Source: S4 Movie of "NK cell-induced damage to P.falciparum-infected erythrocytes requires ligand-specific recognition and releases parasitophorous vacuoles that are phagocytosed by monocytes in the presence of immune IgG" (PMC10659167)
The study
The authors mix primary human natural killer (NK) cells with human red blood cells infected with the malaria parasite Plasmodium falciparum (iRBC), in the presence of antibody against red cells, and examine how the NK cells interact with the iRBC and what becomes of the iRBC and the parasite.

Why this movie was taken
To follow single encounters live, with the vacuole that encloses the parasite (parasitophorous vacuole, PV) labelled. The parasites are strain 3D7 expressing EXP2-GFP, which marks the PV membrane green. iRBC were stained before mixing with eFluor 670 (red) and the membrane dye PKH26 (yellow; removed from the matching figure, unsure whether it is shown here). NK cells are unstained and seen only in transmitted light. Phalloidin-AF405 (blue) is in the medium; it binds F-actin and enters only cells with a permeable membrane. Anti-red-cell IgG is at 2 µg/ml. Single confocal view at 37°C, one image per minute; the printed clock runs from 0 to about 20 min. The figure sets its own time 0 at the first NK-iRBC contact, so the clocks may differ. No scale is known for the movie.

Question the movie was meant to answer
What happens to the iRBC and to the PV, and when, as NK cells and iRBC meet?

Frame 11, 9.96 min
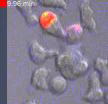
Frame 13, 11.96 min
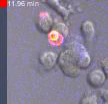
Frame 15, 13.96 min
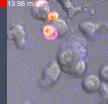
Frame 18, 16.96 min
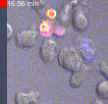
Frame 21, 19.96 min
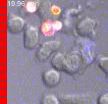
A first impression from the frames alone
An intact PV appears to leave its lysed host and stays closed for 7 min. Seen: no free ring at 11.96 min. At 12.96 min a closed ring lies beside the remnant of the separate iRBC in the same minute that the remnant turns bright with phalloidin. By 13.96 min the NK cell and its ghost move away and leave the ring behind. The ring keeps its width, holds eFluor 670 inside and excludes phalloidin to 19.96 min. Inference: the host skeleton folds or is pulled away while the PV membrane, with its contents, is spared. Not only the ring shape but also the labelled contents persist, which suggests that no large PV leak occurred. The exit fell between frames, so a PV from another cell entering the plane, or a shrunken PKH26-stained cell, remains possible.

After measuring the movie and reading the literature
Malaria vacuole left outside its burst red cell
In one event here and one in a sister movie, the ringed sac that holds a malaria parasite is seen outside any visible red cell after natural killer cells attack, here for at least seven minutes; the authors already reported this release.

First, what could not be tested: no z-stack, raw channels, lumen reporter or viability dye exists for this movie, so neither a complete absence of host membrane nor a sealed vacuole is shown.

When a natural killer cell attacks a red cell carrying a malaria parasite, two barriers can fail: the red cell membrane and the vacuole membrane round the parasite. The first reader saw one vacuole ring outside its host and inferred an intact release.

The observation holds for this one ring. It stands apart in eight of eight frames from 12.96 to 19.96 min. Its radius is 3.5 pixels in the six frames where it could be fitted, and its core stays red and dark in green in all eight. A radial profile finds no host envelope around it in six of eight frames; the first two are confounded by touching cells. The same profile finds the envelope of the neighbouring, ghost-held vacuole in four of four frames. A collapsed ghost moves from 14 to about 25 pixels away.

Some measurements go against the reading. Blue on the ring itself is above background, so the ring does not cleanly exclude phalloidin and residual host material is possible. The free ring is brighter in green than T1's ring was inside its host and nearer to T3's, which weakens the assignment to T1. T1 also left the focal plane several times, so absence at 11.96 min does not mean absence nearby. Phalloidin entered T1 by 10.96 min, not first at 12.96.

I put a free vacuole at 85% and T1 as its source at 65%. PKH26 alone is an unlikely source of the ring, because the figure with PKH26 removed still shows it. 'No large leak' is untested: the red dye binds protein amines, and the free parasite of the S3 figure is propidium-positive.

It repeats in two of four other movies: S5, and S3 without the vacuole label. In S4 and S5 together two vacuoles were freed and two stayed in ghosts.

The paper already reports it. Fig 5C has an arrowhead on this ring and the text calls it a released free vacuole. Fig 6 counts free vacuoles as a minority of events. The S3 legend says the NK cell dragged the ghost away, and the Discussion says released vacuoles stay structurally intact. The movie adds five minutes beyond the last printed panel. Retained-versus-free core contrast is a single confounded pair. Interest is low.

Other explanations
1. Vacuole of T2, T3 or an unseen cell entering the plane: about 30%; it would still be a free vacuole. For: S5's free particle vanishes and returns, T1 itself vanishes in frames 7 and 9, and green brightness is nearer T3. Against: position beside T1's ghost, two rings at start and end.
2. Ring with residual or tightly wrapped host membrane, or a ghost out of plane: about 12%. For: blue on the ring is above background. Against: no outer annulus in 6 of 6 readable frames while the neighbour shows one in 4 of 4.
3. Shrunken PKH26-stained intact cell: under 5%. Against: in Fig 5C, PKH26 removed, the ring remains; intact cells in the movie show no yellow outline. Whether the movie file itself has PKH26 is not stated.
4. Natural egress: under 5%. One ring persists, no merozoites seen; in natural egress the vacuole breaks first (PMC11731718, abstract only).
5. Display artefact: under 2%; 8 of 8 frames and the printed figure.

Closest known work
PMC10659167 (opened), the source paper: same ring, same event, same conclusion; left as new is only the stated 7 min persistence in n = 1. PMC6019063 (opened by passages): same subject, NK ADCC lyses iRBC live; no vacuole release in the passages read. PMC8170093 (opened by passages): granulysin versus perforin lysis of late iRBC with LDH as readout for rupture of all membranes; purified proteins, no free PV in the passages read. PMC11731718, PMC5824807 (not opened, abstracts only): natural egress; in the first the vacuole breaks before the red cell membrane.

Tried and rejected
Ring fit in frames 14-15, and T1 frames 1 and 4, rejected: locked onto neighbouring edges. Core blue exclusion as proof of a sealed PV rejected: intact cells (T2 interior B 89) and the ghost-held ring (core B 91 in frame 13) also read low, chroma compression distorts blue, and the free ring's rim reads high. Green in the white collapsed ghosts (G 232-244) as leaked EXP2-GFP not accepted: PKH26 or phalloidin bleed-through or clipping could give it; raw channels are not available. Brightness matching of rings to donors not relied on, because host colour and clipping shift it, but it counts against T1. S5 sizes (5.3-8.7 px) not compared absolutely: no common scale.

